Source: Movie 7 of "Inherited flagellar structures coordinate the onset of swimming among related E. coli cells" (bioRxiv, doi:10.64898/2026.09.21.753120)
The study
The authors grow Escherichia coli (K-12 MG1655) in a mother machine, a microfluidic chip of narrow dead-end growth channels, and follow flagellar gene expression, flagellar assembly and the start of swimming in single cells and their descendants.

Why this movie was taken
It follows a flagellar structural protein and flagellar gene transcription in the same cells. Two channels of the same field are stacked, both greyscale. Top: mLemon-FliM, a fluorescent fusion to a C-ring protein of the flagellar basal body; the authors count its spots as hook-basal bodies. Bottom: PClassII-sCFP3A, a transcriptional reporter for Class II (early) flagellar genes, from the fliA promoter; brighter means more reporter. Each vertical file of cells is one growth channel. The chip has traps (side ports with back-pressure) that hold swimming cells in place. Cells are in conditioned medium (filtered from a grown culture). No mutation is stated for this movie, so presumably wild type. The printed clock runs 0 to 672 min over 113 frames, about 6 min apart; what time zero marks is not stated. Scale bar 5 µm.

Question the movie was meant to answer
How do the FliM signal and the Class II reporter behave over time in individual cells and their descendants, and how, if at all, are the two related?

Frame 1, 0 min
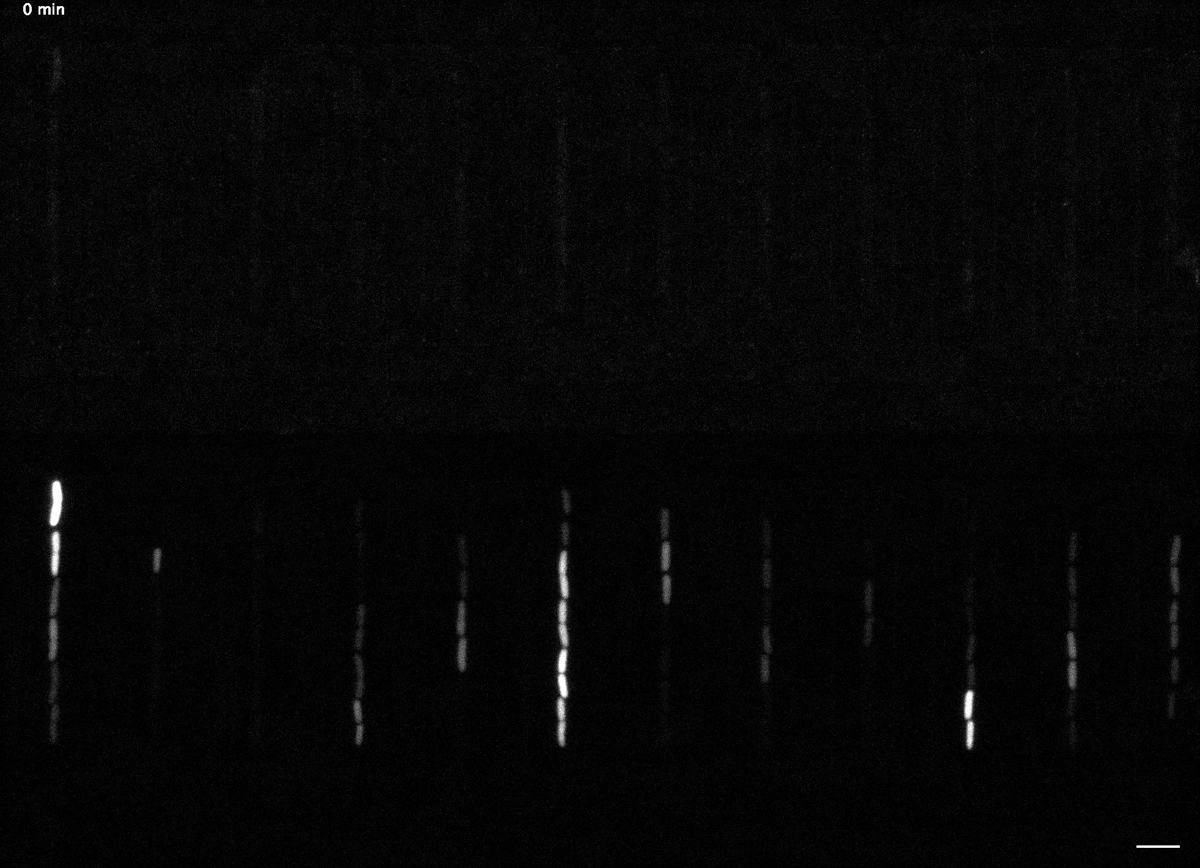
Each file is a small *E. coli* lineage, so neighbours are usually close relatives. From other work, the master regulator FlhDC switches on Class II genes, which encode the hook-basal body and the sigma factor FliA. FliA then drives the Class III genes for filament and chemotaxis. FliM is itself a Class II product, and about 34 or more copies form each motor's C-ring, so an assembled basal body should appear as an mLemon spot, while unassembled FliM should look diffuse. The movie tests whether spots follow Class II transcription, with what delay, and how both pass to daughters.

At time zero, cells in the same medium differ widely in Class II expression. One file is bright along most of its length, another is nearly dark, and some hold an adjacent bright pair beside dim cells. Such matched pairs are probably sisters that inherited reporter from one active mother. Because sCFP3A is probably stable and lost mainly by dilution, brightness records recent as well as current promoter activity.

FliM shows only faint haze, clearest in the most reporter-loaded cell at one open end and slightly stronger in the files with most reporter, with no convincing spots. Even a file nearly dark for Class II has some haze, so part may be autofluorescence. The FliM tag is far dimmer than the reporter, so a cell must be strongly active before its FliM stands out, and basal bodies could be present but undetected.

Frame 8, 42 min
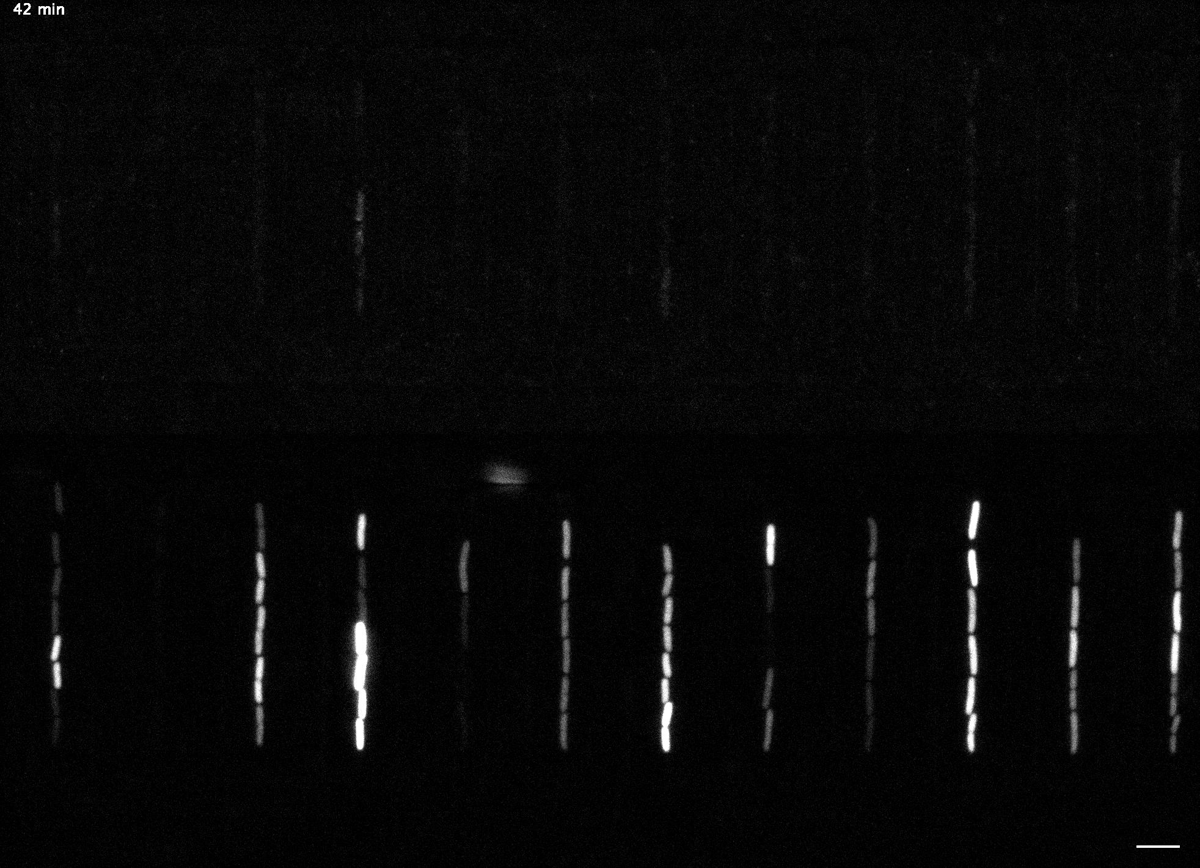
Class II transcription is pulsing in separate lineages rather than rising everywhere. In a file that was nearly dark, reporter builds from about 12 min until most cells are bright. Another file, bright along its length, dims fairly evenly by 42 min, as expected if promoter activity fell and growth diluted stable sCFP3A. Growth also pushes bright cells toward the open end. One file loses them and shows almost no reporter, while in another a bright pair at the closed end gives way to a whole bright file, probably its descendants plus renewed transcription.

The strongest activation occurs near the closed end of one file, where FliM rises together with the reporter rather than after it. FliM is faint there by 12 min and clear by 18 min, and it stays near that level while the reporter climbs on into heavy display saturation by 36 min. By 36–42 min this FliM is no longer even along the cells but broken into a few brighter grains, perhaps early C-rings. An equally bright-looking cell elsewhere shows little FliM, arguing against simple bleed-through, although saturation may hide a reporter difference.

A blurred, reporter-positive object lies beyond the open ends from 18 min. It may be a trapped cell; swimming cannot be established.

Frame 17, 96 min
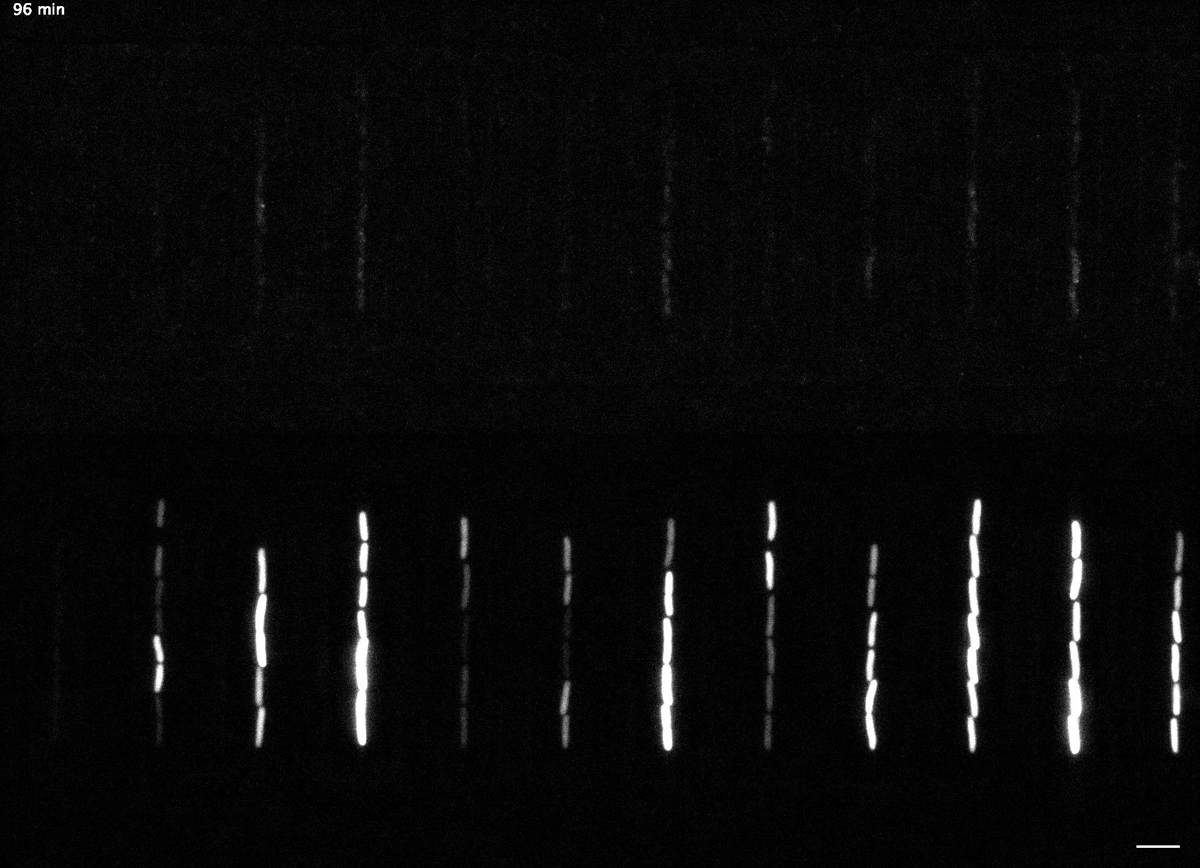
Class II promoters are firing in several more lineages, and FliM is accumulating mainly where reporter is strongest. A nearly dark file gains faint reporter by 72 min and holds a bright adjacent pair among dimmer relatives at 96 min, so neighbouring kin can diverge within about one generation. Conversely, growth carries another file's bright pair and its progeny out the open end, leaving almost dark cells. That file's darkening is thus replacement by an inactive branch, not shutdown.

The most active file abruptly loses its most heavily loaded cells, with their speckled FliM, between 54 and 60 min. A loss within 6 min exceeds growth pushing, so flow or motility may contribute. The few closed-end cells left behind refill the file with bright descendants by 96 min, which probably required continued transcription as well as inheritance. These descendants carry grainy FliM with several distinct specks from about 72 min.

Elsewhere, FliM is now clearest in closed-end cells whose reporter climbed earlier, and specks appear there too, plausibly C-rings. Cells that look equally saturated still differ in FliM, but the FliM-rich ones also have the widest reporter halo, so hidden reporter differences explain at least part of this. The object beyond the channels has gone by 60 min.

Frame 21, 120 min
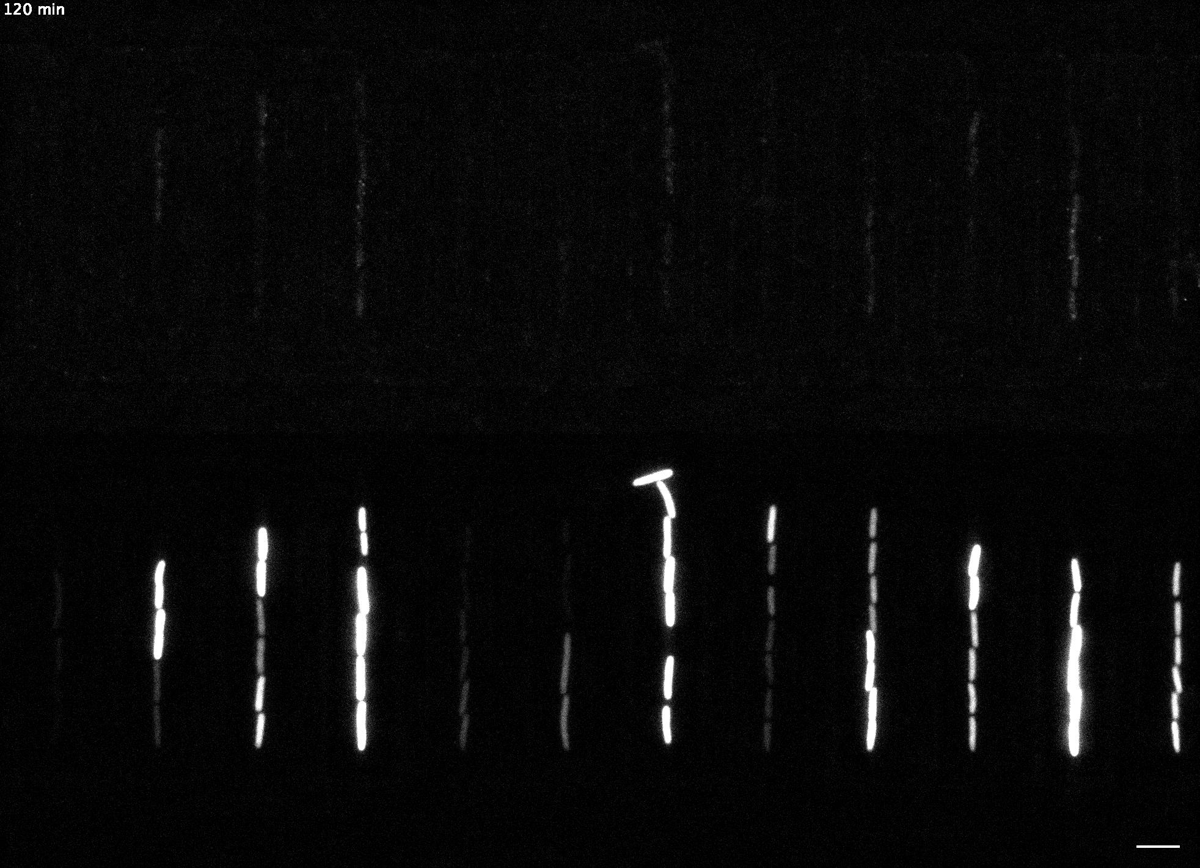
Class II activity is resolving into sharply separate branches within files, and FliM follows the bright branches. The bright pair noted among dim kin at 96 min grows into a longer bright group. FliM first stands out there at about 102 min and strengthens by 108 min, while dim relatives at the closed end stay nearly FliM-free. The reporter keeps climbing over the same frames. Because the FliM tag only rises above background in strongly active cells, its later appearance is not by itself evidence of an assembly delay. In two other files, brightly active cells carry FliM toward the open end as their closed-end relatives dim and lose FliM signal, consistent with transcription falling and both products being diluted by growth.

In the most active closed-end lineages, FliM is now resolved into discrete bright puncta along the cells as well as diffuse signal. They are concentrated in the cells with most reporter and nearly absent from dim ones, as expected for assembled C-rings, though they overlap too much for exact counts per cell.

In one uniformly bright file, a gap opens abruptly at 120 min and a bright cell lies across the channel mouth. Growth pushing alone would not make a gap; motility or flow could.

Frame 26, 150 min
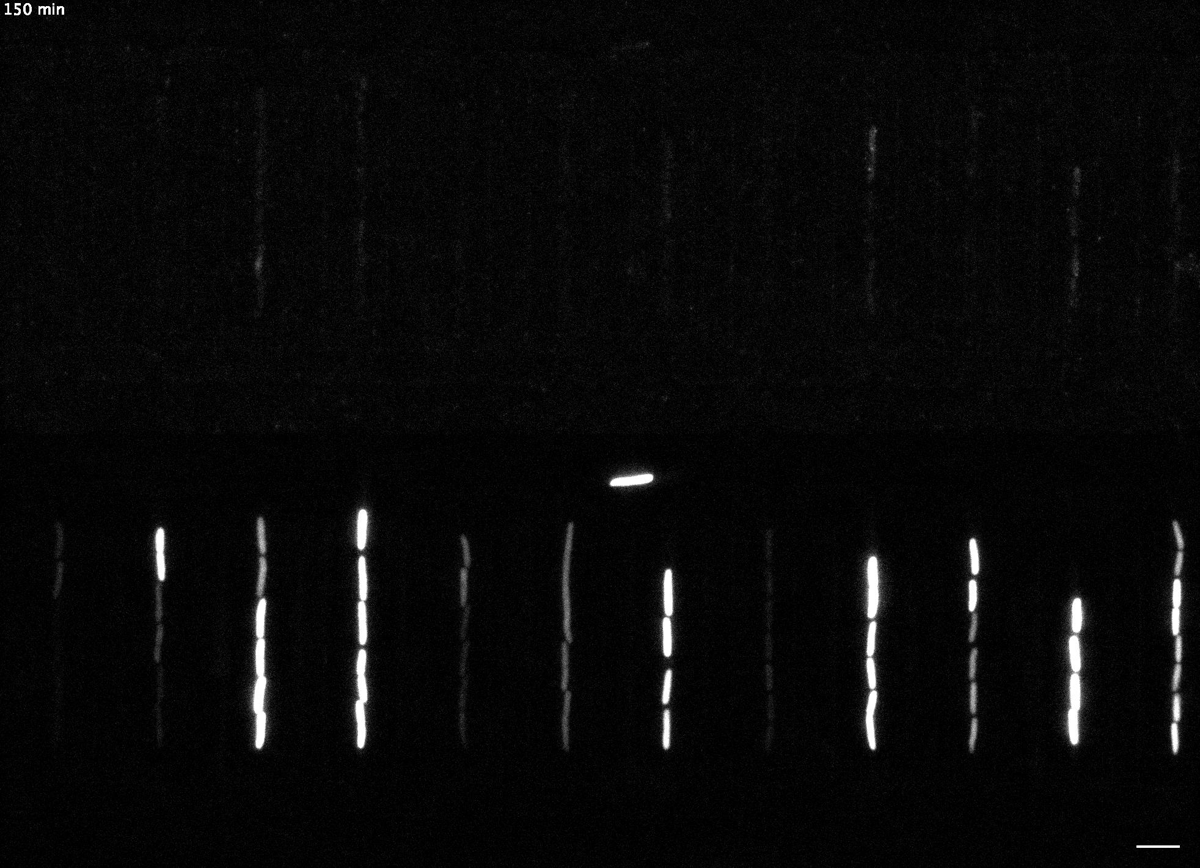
Class II-active branches are turning over quickly, and FliM rises and fades along with the reporter. In a file that was split at 120 min, growth carries the bright open-end branch out while closed-end relatives brighten. By 150 min their descendants form a bright group with rising, grainy FliM, including one brighter patch. In another file, the bright closed-end branch has displaced its dim kin, and its leading cell is strongest for both signals. A third file still looks saturated while FliM fades, but its reporter halo shrinks too, so synthesis has probably slowed and growth is diluting both products.

The most active closed-end file falls to two cells between 126 and 132 min, losing front cells that carried bright FliM puncta, then reaches four bright cells by 150 min. A loss that abrupt suggests escape or flow, not growth alone. The survivors and their daughters still hold distinct FliM specks at 144–150 min, as expected if C-rings are passed on at division, though new assembly would look the same. The 120 min gap closes by 126 min. Beyond that file's mouth, a bright cell, possibly the one lying across it earlier, stays nearly in place and elongates from 132 min, so it is alive and perhaps trapped; swimming remains unproven.

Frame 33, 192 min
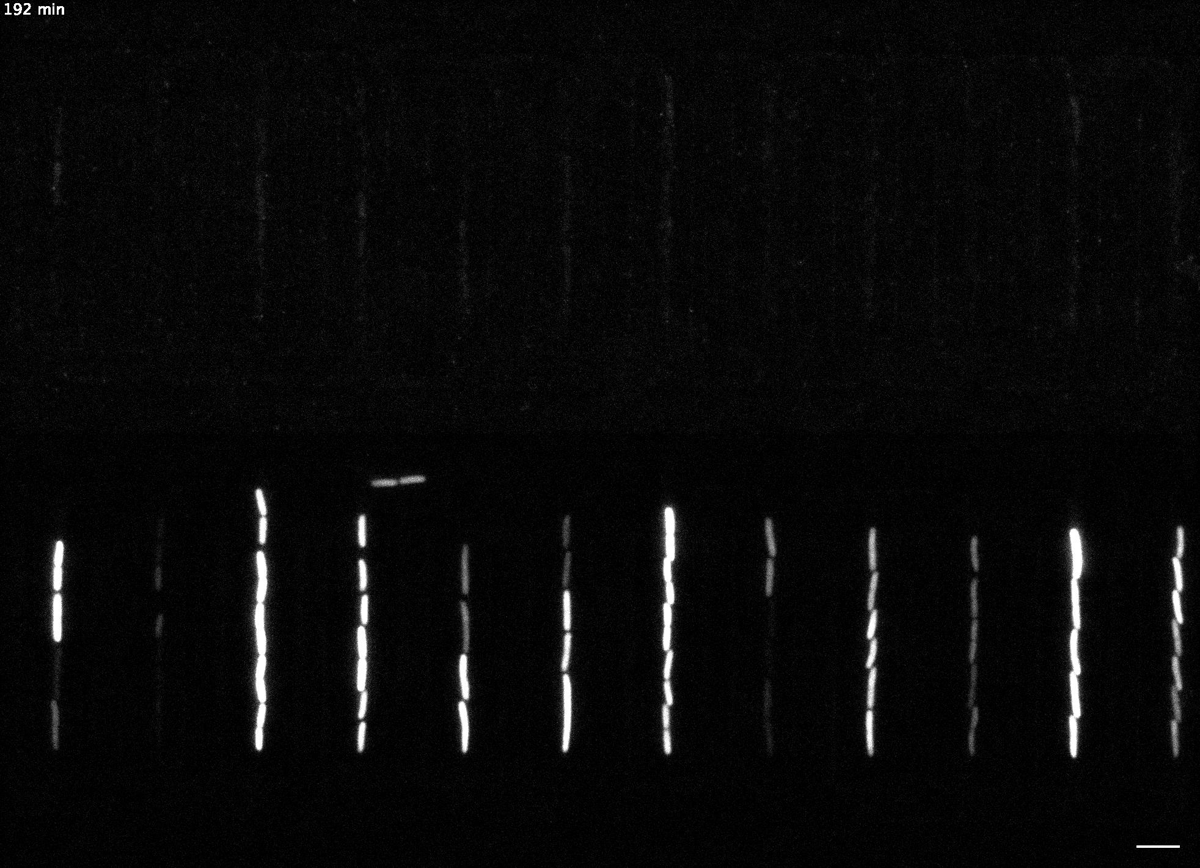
Class II promoters are switching on afresh in branches that were dim, and FliM comes up with the reporter. In one nearly dark file, an adjacent pair gains faint reporter by 168 min and is bright by 180 min. FliM is already traceable there from about 174 min and becomes clear at 186–192 min, first in the rear cell of the pair, but not in its dark neighbours. Closed-end cells of another file behave the same way, with FliM faint while their reporter is still climbing. At each reporter level FliM is about as strong as in other cells, so the later moment at which it becomes obvious mostly reflects a dimmer tag. A long assembly lag is not needed.

Off-phases appear too. One file loses its FliM-rich open-end cell between 162 and 168 min, and its remaining kin dim in both signals, as growth dilution predicts. The long-active speckled file sheds haloed, FliM-rich front cells between 180 and 186 min.

The trapped bright cell, faintly FliM-positive, elongates until 162 min, is about half as long by 168 min, probably after division and loss of one daughter, regrows and vanishes by 186 min. A dimmer cell swings out of another file's mouth at 174 min, lies outside by 180 min and divides in two by 192 min. Neither shows swimming.

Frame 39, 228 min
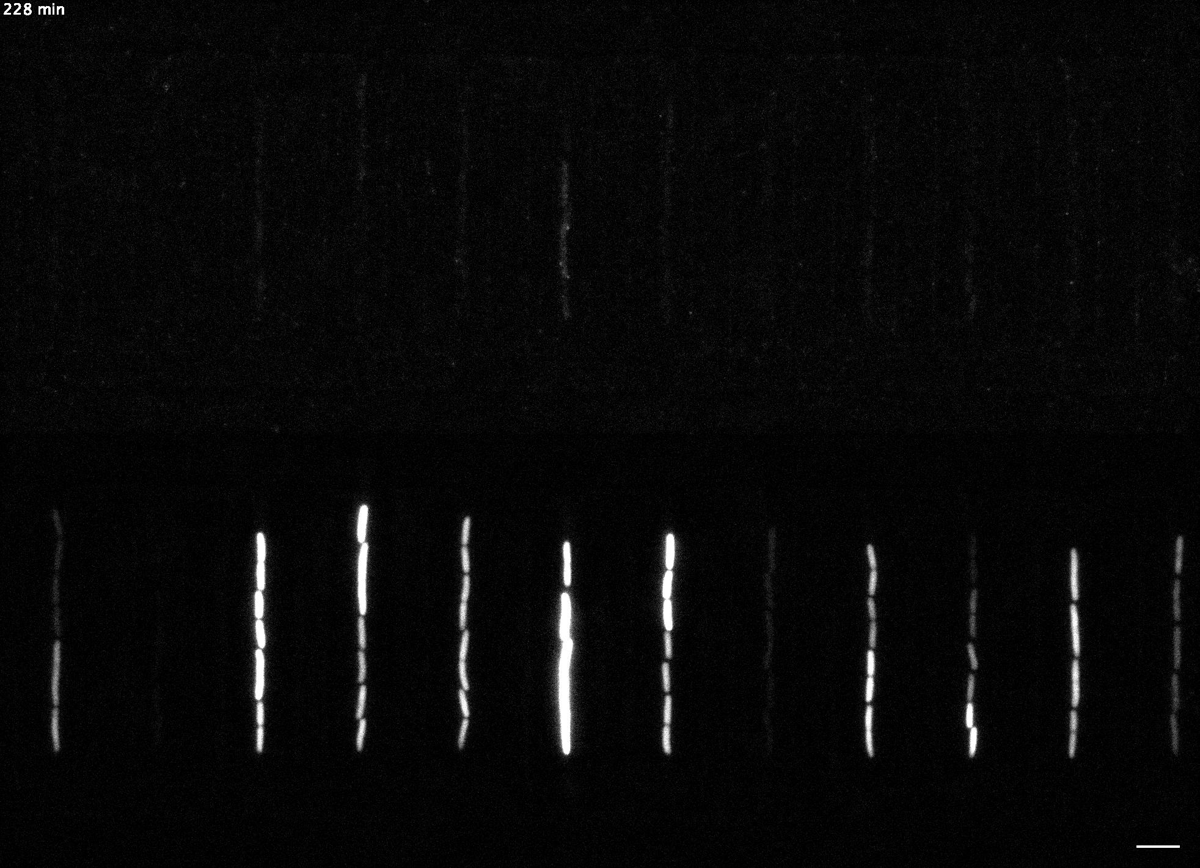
Class II activity now concentrates in a few strong pulses, and the strongest is accompanied by FliM build-up. In one file whose closed-end cells were already bright, reporter keeps climbing into heavy saturation. FliM there is clear by 204–210 min and, by 228 min, strongest in the field, with several brighter grains along the cells. FliM looks mostly diffuse at first and gains discrete puncta from about 216 min, consistent with C-rings assembling from an accumulating pool, though they are hard to count exactly. The sustained rise despite growth requires ongoing synthesis, not just inheritance.

A nearly dark file shows how local a pulse can be: one cell goes from faint at 198 min to bright at 216 min with FliM detectable, then leaves by 222 min, and its kin stay dark. Elsewhere, two closed-end cells switch on after 210 min, with faint FliM by 228 min. Another file loses its bright, FliM-positive cells between 210 and 216 min, leaving dim relatives, while other files dim gradually, probably by dilution.

Outside, one of the paired cells is gone by 198 min; the other elongates, then disappears by 216 min.

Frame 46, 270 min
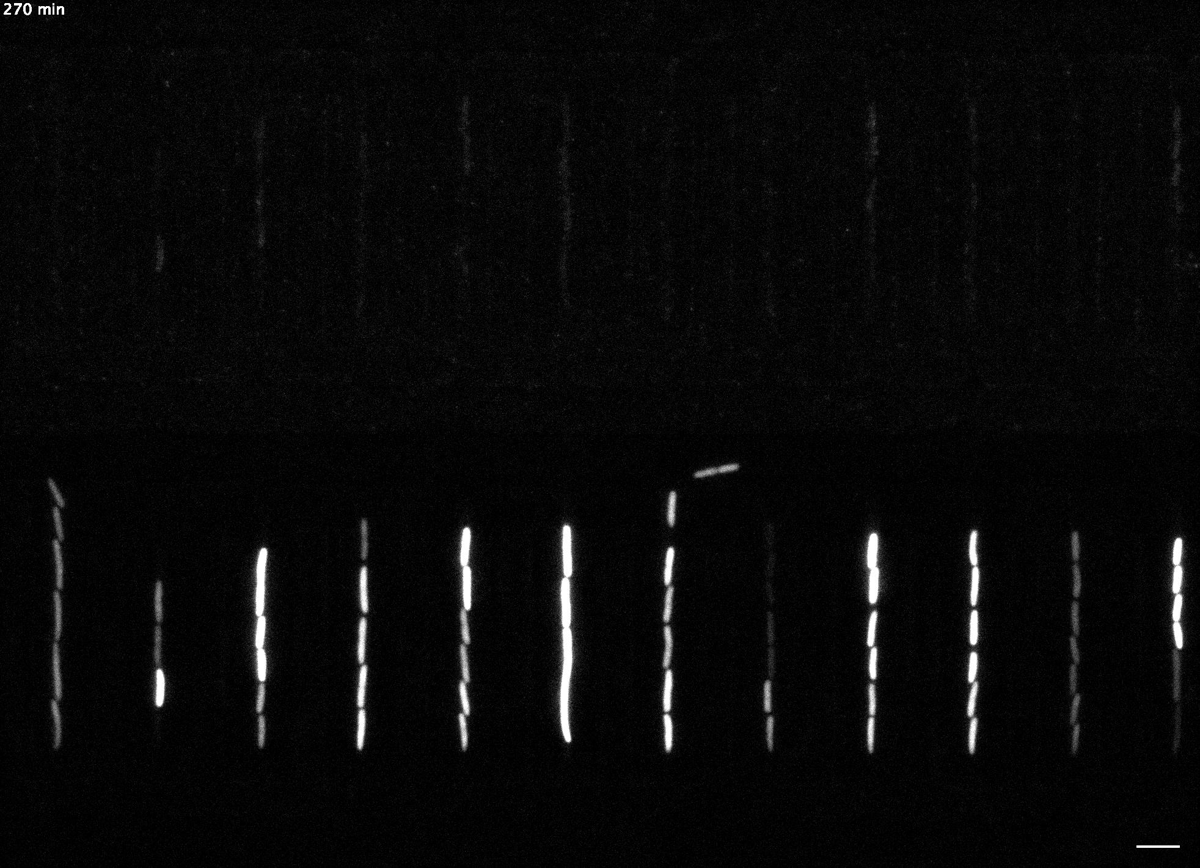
Class II activity is spreading through some lineages while the strongest pulse subsides. In the dominant file, FliM peaks around 240 min with bright specks still visible at 252–258 min, then becomes fainter and more even. The reporter stays saturated but its surrounding glow shrinks, so synthesis has probably slowed and growth is diluting both products.

The far-end file shows a new branch from start to finish. From mostly dim kin, a pair is bright by 252 min and becomes four bright, FliM-positive cells by 270 min, while closed-end relatives darken. Two closed-end cells that switched on after 210 min have likewise founded a uniformly bright file, though its FliM remains faint. Another file loses reporter gradually in every cell.

In the nearly dark file, one branch deep in the channel has held faint reporter since about 240 min, and its rearmost cell jumps to saturation between 264 and 270 min. FliM is already visible in that cell at 264 min, while its reporter is still modest, and is clear at 270 min. The cell sat behind its kin throughout, so this is local activation, and FliM leads rather than follows, probably because mLemon becomes fluorescent faster than sCFP3A. From another file, two moderately bright cells leave, and a constricted cell, possibly one of them, lies outside; swimming remains unproven.

